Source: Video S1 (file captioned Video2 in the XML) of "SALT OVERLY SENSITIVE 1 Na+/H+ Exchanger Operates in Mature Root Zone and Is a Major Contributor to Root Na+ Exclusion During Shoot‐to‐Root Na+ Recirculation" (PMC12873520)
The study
The authors use radioactive tracers and ion-selective microelectrodes to follow sodium in Arabidopsis thaliana seedlings, comparing wild type (WT) with sos1 mutants, which lack a plasma-membrane Na+/H+ antiporter.

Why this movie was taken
To follow sodium applied to the shoot in intact plants. A 1 µL drop of 22Na+ solution was put on one cotyledon of 7-day-old seedlings, with roots held between solid medium and a scintillator plate. A CCD camera recorded light produced by the radiation: 15 min in darkness each hour, then 45 min of illumination. Colour is pseudocolour for signal; no colour key is given, and white appears to be the top of the range. WT is left of the dotted line, sos1 right. The printed clock runs from 1 h to 24 h. Scale bar probably 20 mm, as in the related figure.

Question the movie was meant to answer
Where does the 22Na signal appear over a day, how does it change with time, and does it differ between WT and sos1?

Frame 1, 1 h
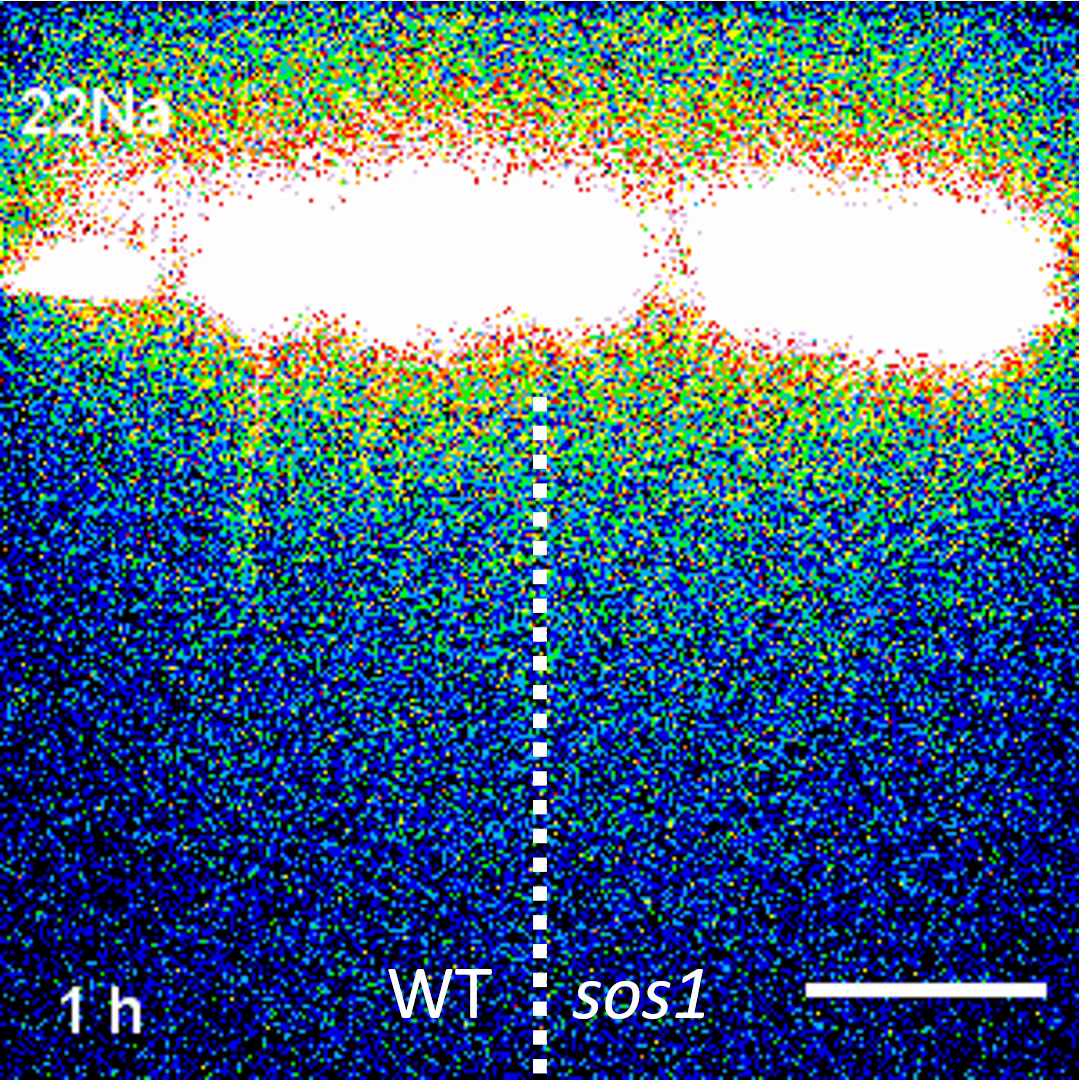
Each Arabidopsis seedling here is a sodium source joined to a potential sink: one cotyledon carries the 22Na+, and the phloem, which normally delivers sugars from shoot to root, offers a route down through the hypocotyl. Other work places SOS1 at the plasma membrane of root-tip epidermis and of cells around the xylem, where it exports Na+ using the H+ gradient built by proton pumps [PMC9009148]. SOS1 could therefore affect both the movement of sodium within the plant and its release from the root. Comparing WT with sos1 asks whether shoot-applied sodium reaches the root, where it collects, and whether that depends on this antiporter.

At 1 h, nearly all the tracer is still in or on the shoots of both genotypes, whose signal is saturated, so cotyledon uptake cannot be separated from the undrained drop. One WT seedling probably already has sodium entering its root, since a faint, narrow streak descends about 2 cm below the shoot (if the bar is 20 mm). Phloem transport could cover that distance in an hour, but solution creeping along the surface could too. The sos1 roots show no distinct track. The diffuse haze is probably partly spread from the intense source and partly general detector background, since it extends beyond the reach of any root, and it could hide weak root signal, so no genotype difference can be claimed yet.

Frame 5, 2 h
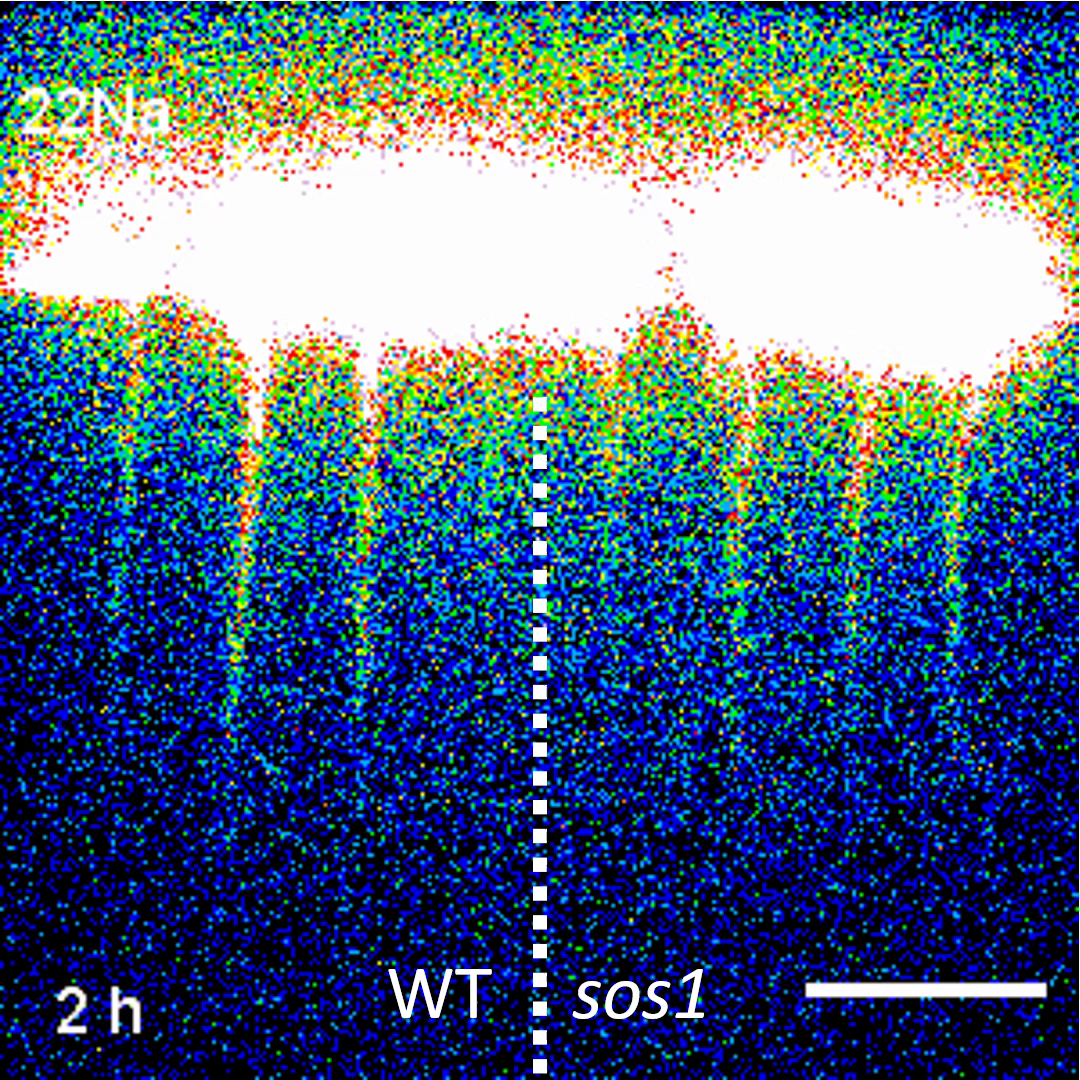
Sodium is now moving from shoot to root in both genotypes, and so far the WT roots carry at least as much as the sos1 roots. The WT streak seen at 1 h has strengthened and its detectable end is now roughly 3.5 cm below the shoot signal. Two other WT seedlings also show clear narrow tracks and a fourth a bare hint, while all four sos1 seedlings show one, weakest nearest the WT plants. Parallel tracks in separate plants make transport along each root's vascular strand, most likely in the phloem, more plausible than chance creep of the drop, though surface flow is not excluded.

Each track fades away from the shoot, as expected if tracer is still filling the path and leaking into or being held by surrounding tissue. Phloem sap in other Arabidopsis work moves at tens to about 200 µm per second [PMC13154432], much faster than this apparent advance of about 4 µm per second, so cotyledon uptake, loading or detection probably sets the pace. Lower background haze also makes the tracks easier to see.

SOS1 is evidently not essential for this descent, and WT cotyledons are not slow to load at the start. Seedlings vary within each genotype, and no clear enrichment at root tips is visible yet.

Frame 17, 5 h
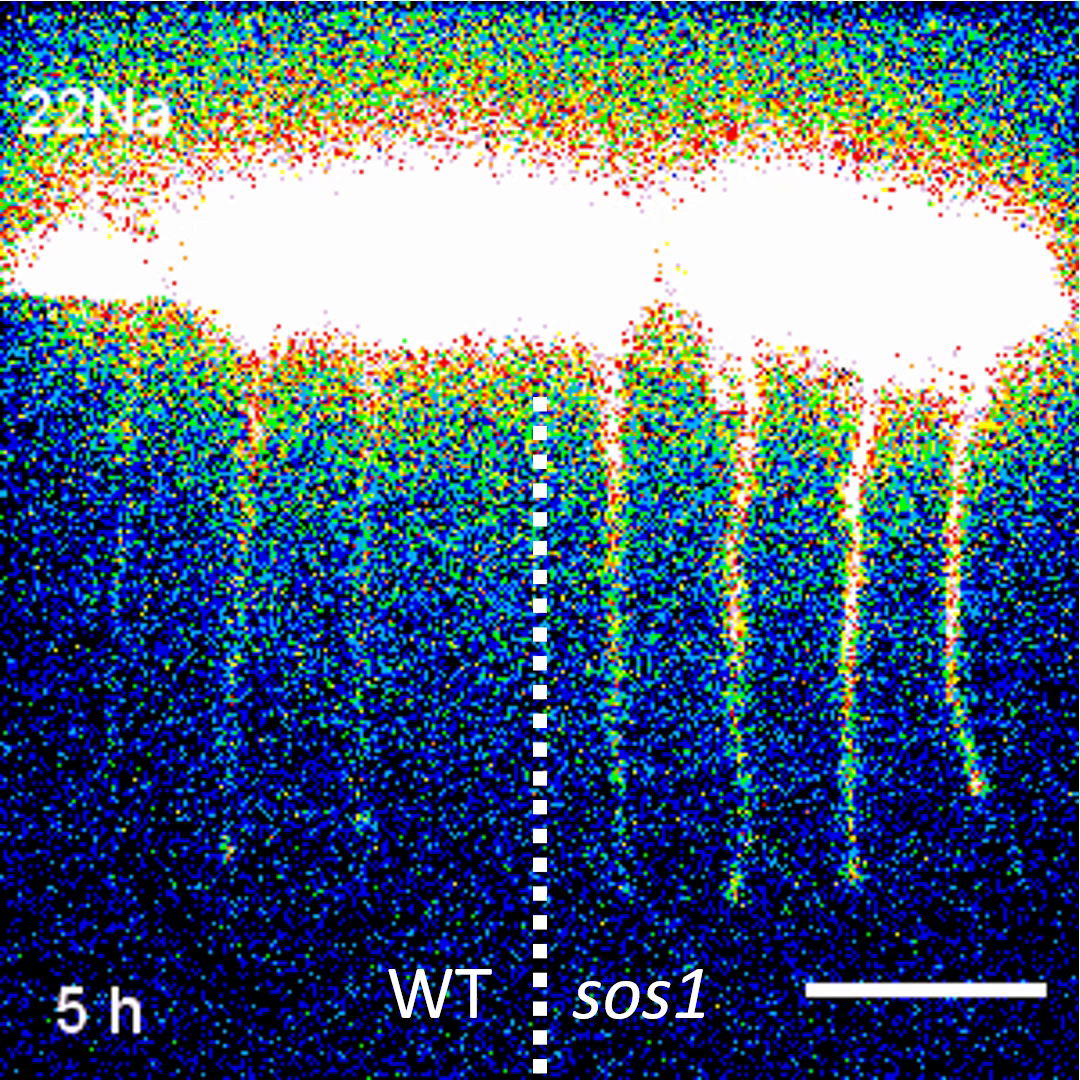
The two genotypes now part ways: sos1 roots keep gaining sodium along their whole length, while WT roots empty from the shoot end as sodium moves on to their tips. All four sos1 roots carry a track by 5 h, strong in three. Those three end in a brighter spot, probably the root tip, where phloem unloads; all three show it by 4 h. Tracer that follows a bent root to its end fits vascular delivery better than surface creep.

The WT tracks hold their load to about 3 h while their lower parts still fill, then weaken. By 5 h the upper tracks have lost about half of their 2 h signal, yet spots at two likely tips, first seen at 3-4 h, have appeared or strengthened. A pulse of sodium seems to be passing down these roots, so supply from the shoot may be falling while earlier sodium still arrives at the tip. Since 22Na decay is negligible over hours, the upper root must be losing tracer faster than it receives it. SOS1 probably contributes by exporting sodium to the medium, and its loss would trap sodium in sos1. Return to the shoot through the xylem, or a falling supply from WT cotyledons, could also contribute; the saturated shoots hide both, and no halo of released tracer is distinguishable around WT roots.

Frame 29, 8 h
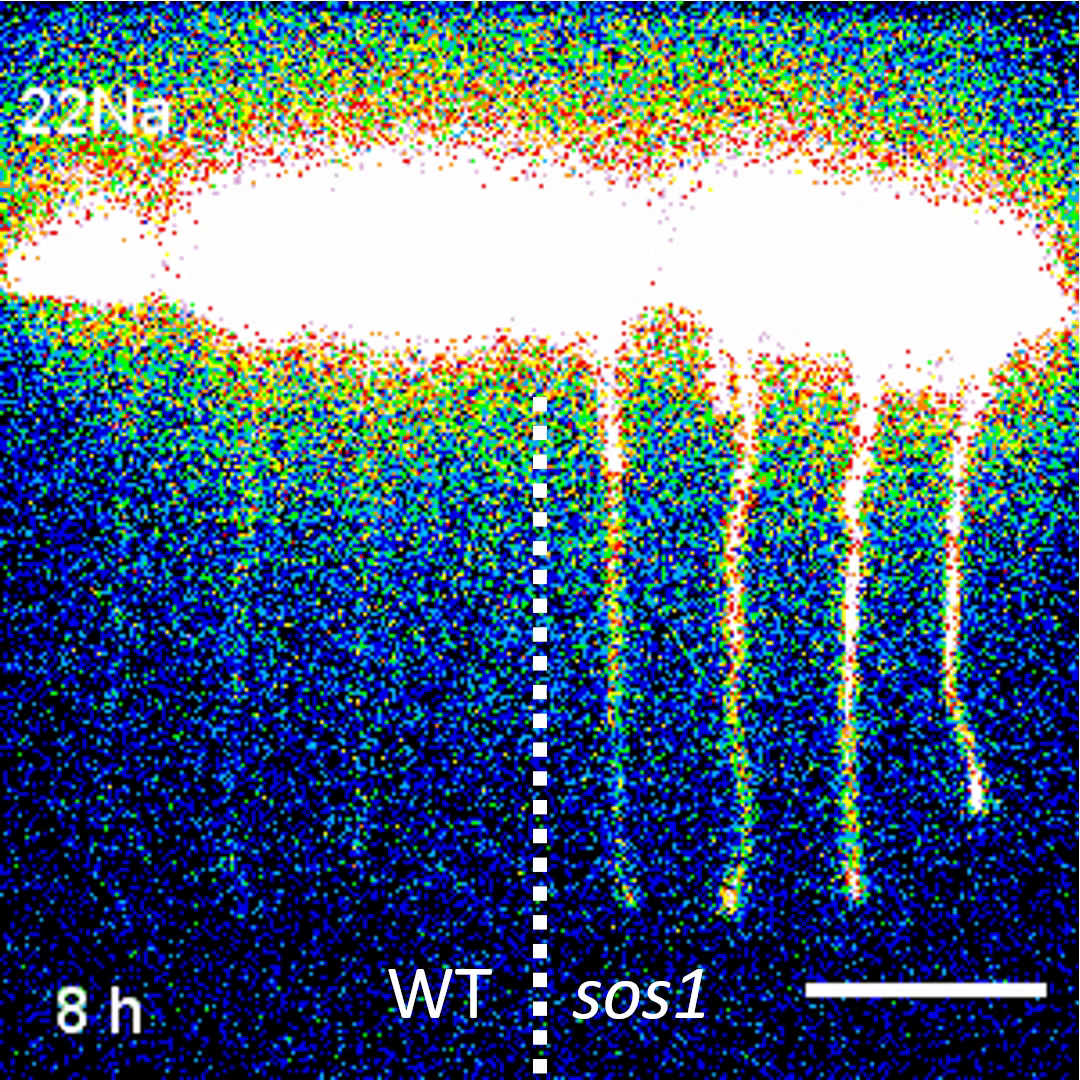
The sos1 roots are still accumulating sodium, increasingly at their tips, while the WT roots have lost about two-thirds of their peak signal. In sos1, the tips brighten more clearly than much of the already strong upper track, and even the weakest root now ends in a small spot. Tips are strong phloem sinks, so sodium probably arrives with the sap and stays in cells that cannot export it through SOS1. The tip spots of three sos1 roots also move about 1.2-1.4 mm onward (if the bar is 20 mm), most likely because these roots are growing and carrying their sodium-rich apex with them.

WT roots now fade along their whole length: the tip spots, which outlasted the upper track, also weaken after 5-6 h but are still just detectable. Sodium is therefore not simply draining to the tip and staying there. In other work, Na+ efflux was about three times faster from the distal WT root than from the rest, a difference lost in sos1 [PMC4781850], which would suit clearance of the tips by SOS1. Export along the root, xylem return and a falling supply from the shoot all remain possible; released tracer may be too dilute to stand out from the haze.

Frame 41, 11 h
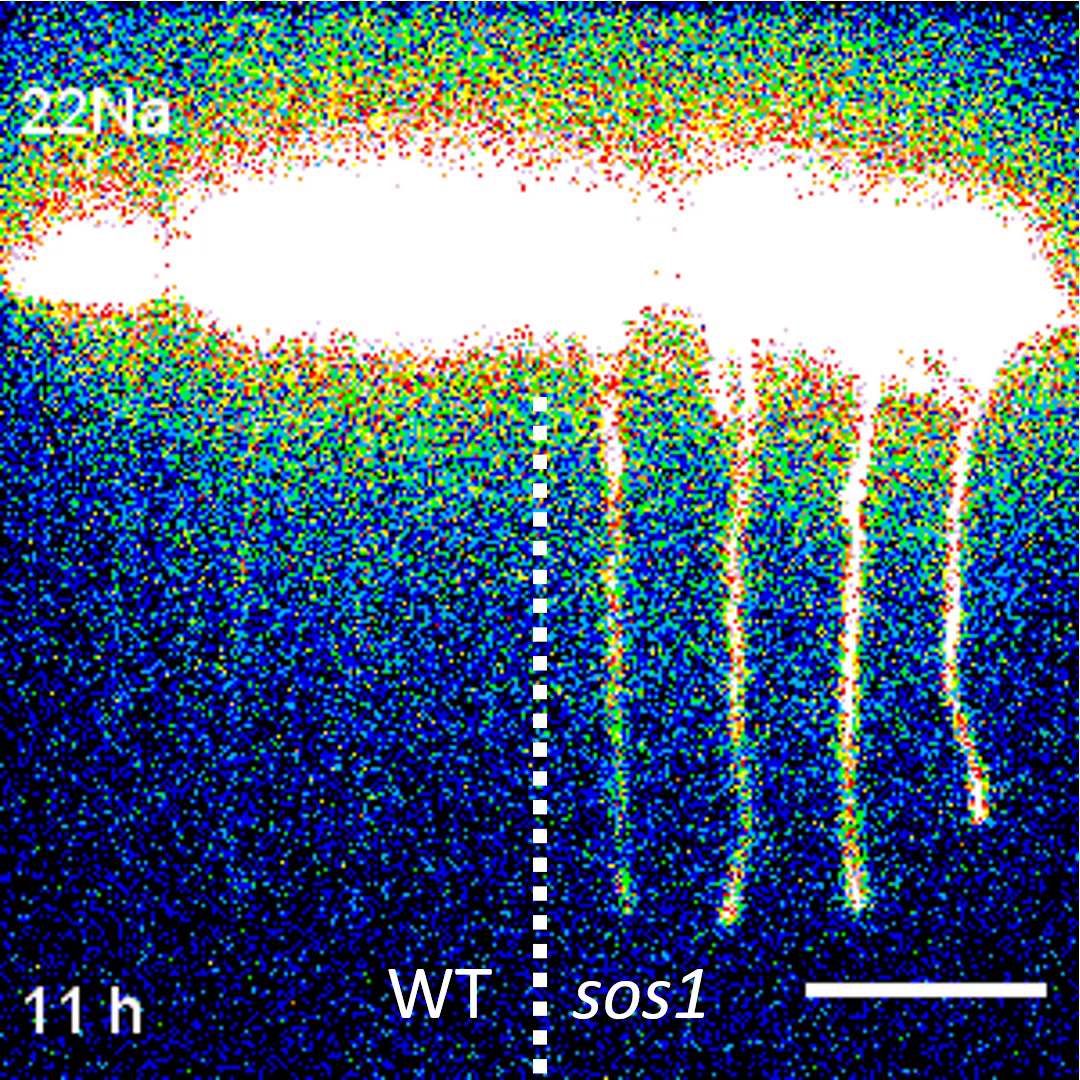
The sos1 roots go on loading sodium, now mainly in their lower half, including the tips. The heavily filled stretch of the two strongest long roots extends further down the root, the segment behind the bend of the curved root fills in, and even the weakest root carries a clearer track to its tip. The tips themselves gain as much as the tissue behind them. So the shoot is probably still supplying the phloem, and tracer is being retained along the way, perhaps leaking into surrounding cells and being stored in vacuoles. Saturation hides further gains in the upper tracks. The tips of three sos1 roots have advanced another 0.7-0.9 mm (if the bar is 20 mm), so they are still growing despite their load, though more slowly than at 5-8 h.

WT roots hold only a small residue, as expected if removal nearly keeps pace with a small delivery, or if little now arrives. One WT track and its faint end remain discernible at 9-10 h and barely at 11 h. That end now lies about 2 mm beyond the 5 h tip spot and is drawn out into a streak, so this WT root has probably grown too, spreading its remaining tracer.

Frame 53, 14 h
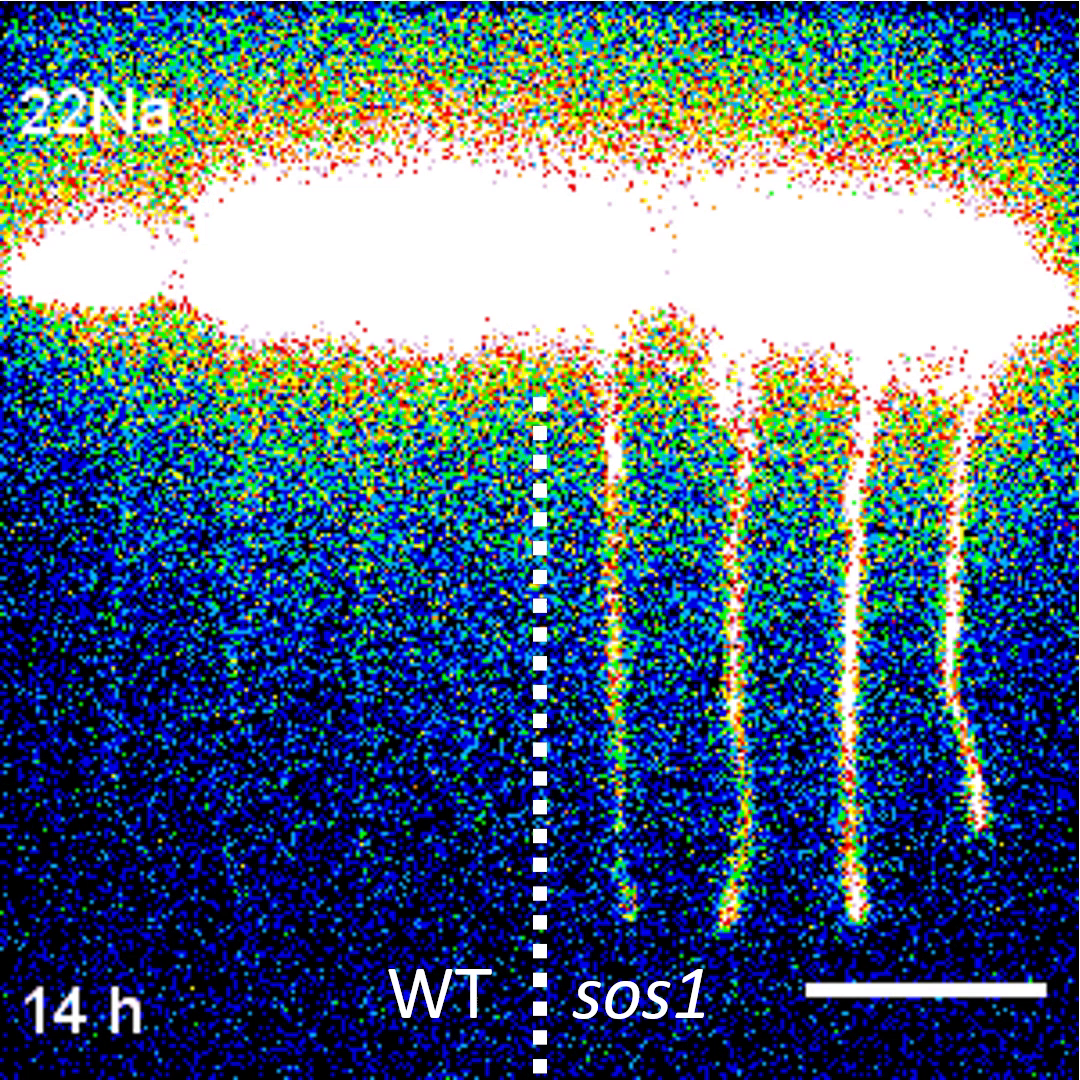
Sodium gain in the sos1 roots has slowed towards a plateau, with what is still being added most evident near the tips. The most heavily loaded long root remains nearly saturated along its middle and its lower end and apex are brighter, and the end of the curved root also fills in. Its long neighbour shows little net gain over its whole length: the upper track is level while the stretch below it still fills slightly. Signal in the unsaturated margins of the roots also rises more slowly, so the slowing is not only an effect of saturation. A falling supply from the cotyledon, with sodium already in the root moving on to the apical sink, could explain this. Tips of the three strong sos1 roots advance about 0.5-1 mm in 3 h (if the bar is 20 mm), so growth continues.

WT roots still hold little sodium, though a weak residue persists along the upper tracks and one faint track and tip region can be picked out through 13 h. That suggests small residual delivery matched by removal, or a small pool that exchanges slowly, without showing whether sodium leaves to the medium or returns to the shoot.

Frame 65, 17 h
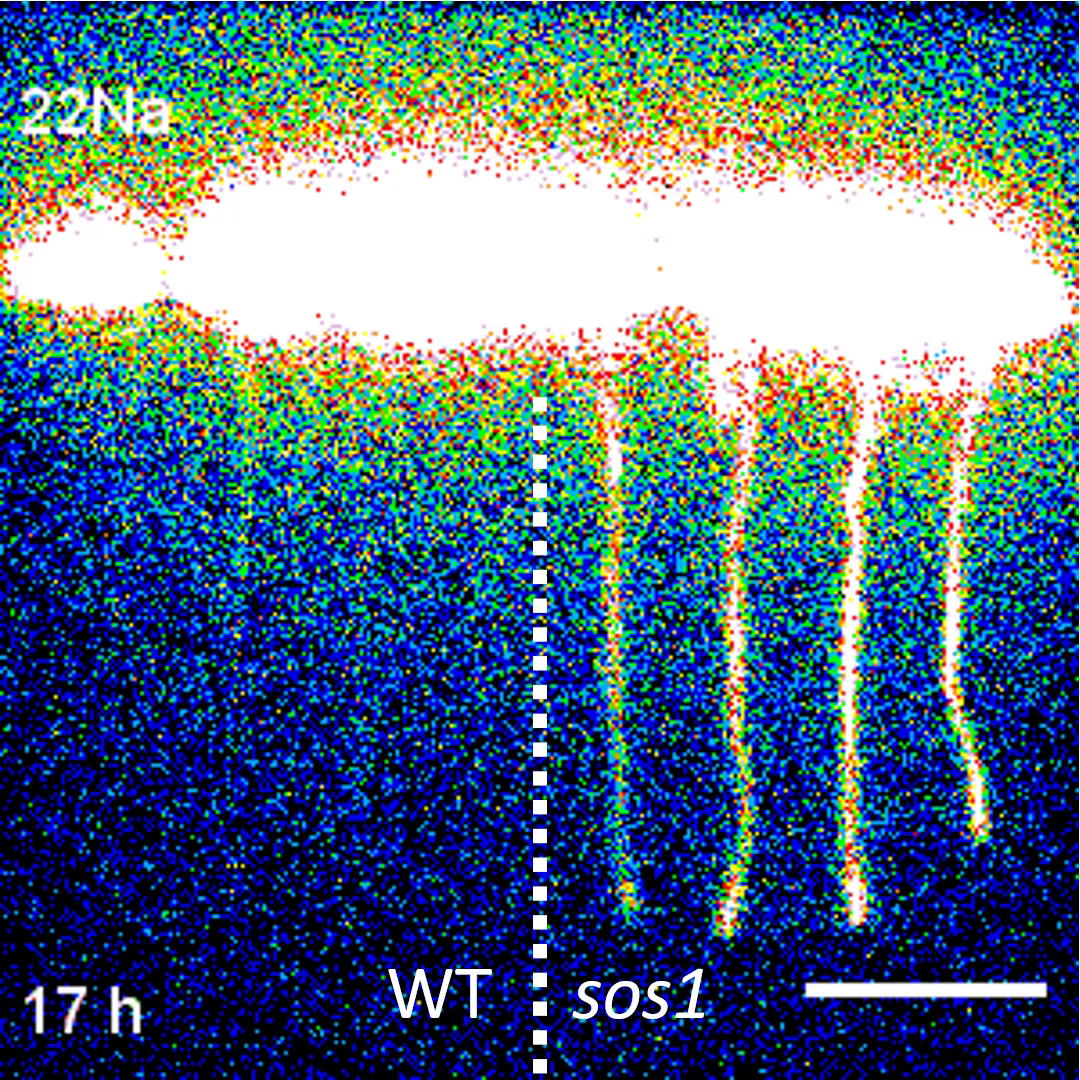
The sos1 roots keep their sodium, and the strong ones still add a little towards their tips. The curved root is now almost continuously saturated from its bend to its apex, and the apices of the two strong long roots are as bright as before or brighter. Gains this small are close to counting noise in any one plant, so the roots are nearing a balance between delivery and loss.

The weakest sos1 root holds its load without a clear gain or loss, from its upper track to its small tip spot. Its supply may have dwindled, or slow delivery may be matched by slow loss through SOS1-independent routes. Its tip shows no clear advance, while the other three move only about 0.2-0.7 mm (if the bar is 20 mm). Their advance has thus slowed from about 0.45 mm per hour at 5-8 h to roughly 0.1-0.2 mm per hour, which suggests that growth is slowing.

WT roots show no re-accumulation. Only a faint upper track remains, clearest below one shoot, and no tip stands out, so any continuing delivery does not build up a lasting root store.

